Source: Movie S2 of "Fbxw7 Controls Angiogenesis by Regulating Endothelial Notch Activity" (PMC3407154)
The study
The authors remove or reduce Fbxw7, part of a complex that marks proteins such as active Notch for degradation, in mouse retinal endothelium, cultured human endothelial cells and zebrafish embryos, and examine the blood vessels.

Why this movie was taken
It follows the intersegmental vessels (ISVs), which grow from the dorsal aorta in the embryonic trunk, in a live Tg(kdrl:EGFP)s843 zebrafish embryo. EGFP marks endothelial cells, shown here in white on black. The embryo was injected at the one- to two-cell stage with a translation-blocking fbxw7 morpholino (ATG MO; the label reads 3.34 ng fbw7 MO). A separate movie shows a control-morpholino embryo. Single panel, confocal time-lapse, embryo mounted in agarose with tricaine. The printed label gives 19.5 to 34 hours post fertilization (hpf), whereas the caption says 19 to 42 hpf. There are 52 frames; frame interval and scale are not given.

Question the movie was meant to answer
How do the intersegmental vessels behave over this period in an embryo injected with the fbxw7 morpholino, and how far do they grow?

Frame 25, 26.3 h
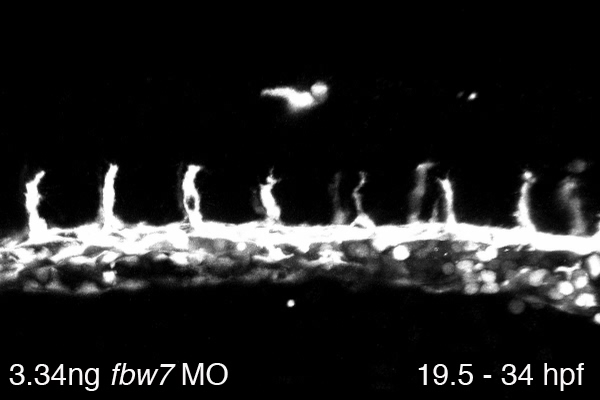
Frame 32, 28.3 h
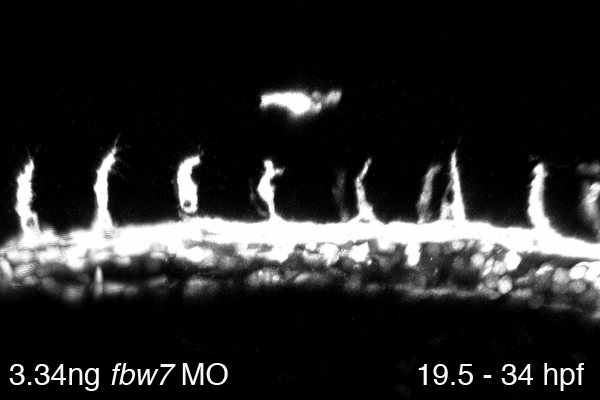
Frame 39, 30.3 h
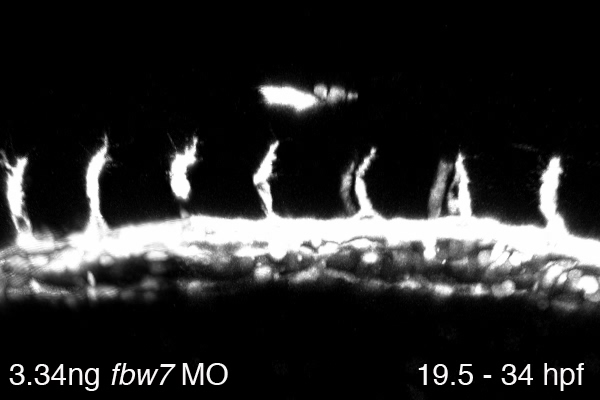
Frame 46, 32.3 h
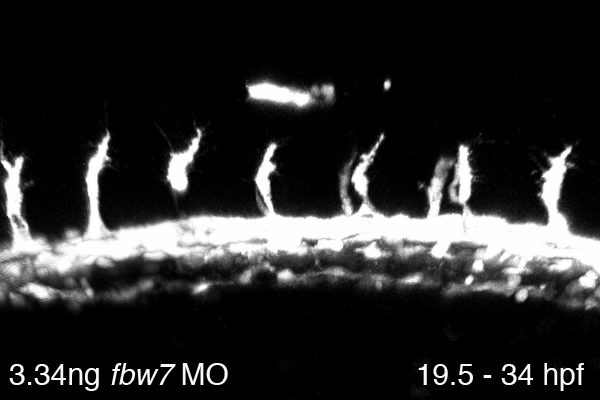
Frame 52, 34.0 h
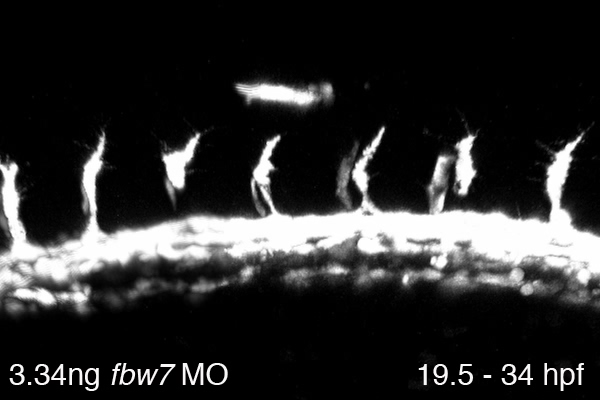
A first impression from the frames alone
An ISV snaps off the aorta while its tip stays bright and active. The neck thins from about 31.4 h and a gap is visible at 33.1-33.4 h. The short aortic stub then disappears while the detached body stays bright with filopodia. Control ISVs in sharp focus keep a link. Inference: tip pulling or cell body advance outpaces stalk-cell supply, or the junction fails. A living endothelial cell that leaves its parent vessel would be a stronger defect than a short sprout.

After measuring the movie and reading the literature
Two stunted vessel sprouts separate from the aorta
In one zebrafish embryo with reduced Fbxw7, two of seven measured vessel sprouts slowly thinned at the base and lost their visible link to the main artery while staying bright and extending fine processes.

What cannot be tested comes first. This is one morphant embryo as a display-scaled projection, with no membrane, junction or nuclear marker, no second morphant and no rescue. The cause, and whether the knockdown is responsible, stay open.

Intersegmental vessels grow as a short chain of endothelial cells: a tip cell climbs and stalk cells keep the sprout joined to the aorta. The reader saw one stunted sprout break away alive. That picture holds: 2 of 7 measured sprouts lose their visible link. In the sharp member of the close pair the neck narrows from about 31.4 h, is a faint thread at 33.1-33.4 h, and in the last two frames is at or near the level of the flanking tissue, while the stub sinks into the aorta. 'Snaps' is too abrupt. ISV3 parts earlier, at about 30.0-30.6 h, and clearly moves away from the aorta. Both bodies stay bright, keep their area and carry filopodia. The other five keep necks, which argues against drift or focus.

Several results pull the other way. Two of 8 control sprouts fade to near background, one with contrasts as low as the morphant gaps, before threads are visible again. Thus 2 of 7 against 0 of 8 is no proof of a difference (one-sided p = 0.20, sprouts not independent). The pair sprout overlaps its dimmer, attached partner and merges with it at low threshold, so a side link is possible. After parting, its gap widens only from 12 to 15 px. A wedge later appears below ISV3 and nearly reaches the aorta. The paper's morphant stills show no clearly detached sprout among roughly 17.

The best account, about 50%, is shortage of stalk cells: the paper counts fewer nuclei per morphant sprout, and control necks also thin as bodies climb, so an unaccompanied cell may draw its tail out until it parts. Junction failure and an unseen tether or side link are about 22% each.

The paper reports short sprouts, no DLAV and fewer cells; passages read do not mention detachment. The kind of event is known: rasip1 mutant sprouts lose junctional hold on the aorta and a stalk cell moves up. What remains new is an unremarked loss of the visible link in two sprouts of one fbxw7 morphant; my searches found no such report for fbxw7. Counting detachments with membrane and nuclear markers in control, morphant, mutant and rescued embryos would decide it.

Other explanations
(1) Primary junction failure at the aorta, as in rasip1 mutants: about 22%. For: a two-sided neck and a shrinking aortic stub look like two cells parting. Against: 5 of 7 neighbours hold; no junction marker to test it. (2) Thin tether below detection, or a side link to the overlapping partner sprout: about 22%. For: control contrasts fall to 1-6 and a thread is later visible [17,33]; the pair ISV merges with its partner below threshold 70-80 [2,8]; residual contrast 12 at fr 52 for the pair [20] and 20 for ISV3 [33]. Against: at fr 51 the pair's gap equals its flank [20], and the stub regresses [10]. (3) Focus or rotation artefact: about 5%. Against: bodies stay sharp and bright, ISV4 and ISV5 keep neck contrasts of 144-217 in the same late frames [33]. (4) Dying vessel: about 1%; area, brightness and filopodia persist. Morpholino toxicity or imaging and anaesthetic stress could lie behind (1) or the preferred account and cannot be separated.

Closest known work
Nearest, opened: PMC8380458 [26], rasip1 mutant zebrafish: the junctional ring at the ventral base of ISV sprouts loses its attachment to the dorsal aorta and a stalk cell moves up; detachment of junctions also after Heg1/Ccm1 loss. Same: basal attachment lost in ISV sprouts, freed cell moves dorsally. Differs: different gene; one cell usually still spans to the aorta there, whereas no link is visible here. What is left as new: only an unremarked visible loss of the whole link in 2 of 7 sprouts of one fbxw7 morphant. PMC3471071 (opened, 21, 28), Hlx1: stalk cells 'critically maintain connectivity with parental vessels'; no detachment in passages read. PMC2685470 (opened, 39), VE-cadherin morphants: tip-to-tip contacts form then detach, not the aortic base. PMC4325377 (opened, 32), UXT: excess Notch activity gives short ISVs with fewer cells; no detachment in passages read. PMC7567607 (opened, 40) and PMC11841990 (opened, 27): none in passages read.

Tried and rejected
Focus and brightness artefacts (neighbours as internal controls, gain 3-6, contrast against flanks). Threshold connectivity over all sprouts [8]: recovers both cases, but flags dim control sprouts from threshold 20-30 as well, and calls the pair ISV detached only from threshold 70-80 because it merges with its partner. Fixed-window neck contrast [33]: recovers both, but some control windows drift off target (negative c7 values late, isolated c1 value of 10 at fr 44) and c6 dim is as low as the morphant gaps; control verdict therefore rests on enlarged frames. 'Body bottom' in [9] locked on the aorta for the pair and was replaced by component tracking [20]. Aortic row for ISV3 in [20] jumps at fr 41 when the stub goes, so its gap width there is not used as speed. Control frame 52 is shifted sideways with its label and was not used alone. No tool calls remained for the recheck; it uses existing results only. Distances are in pixels (no scale given).

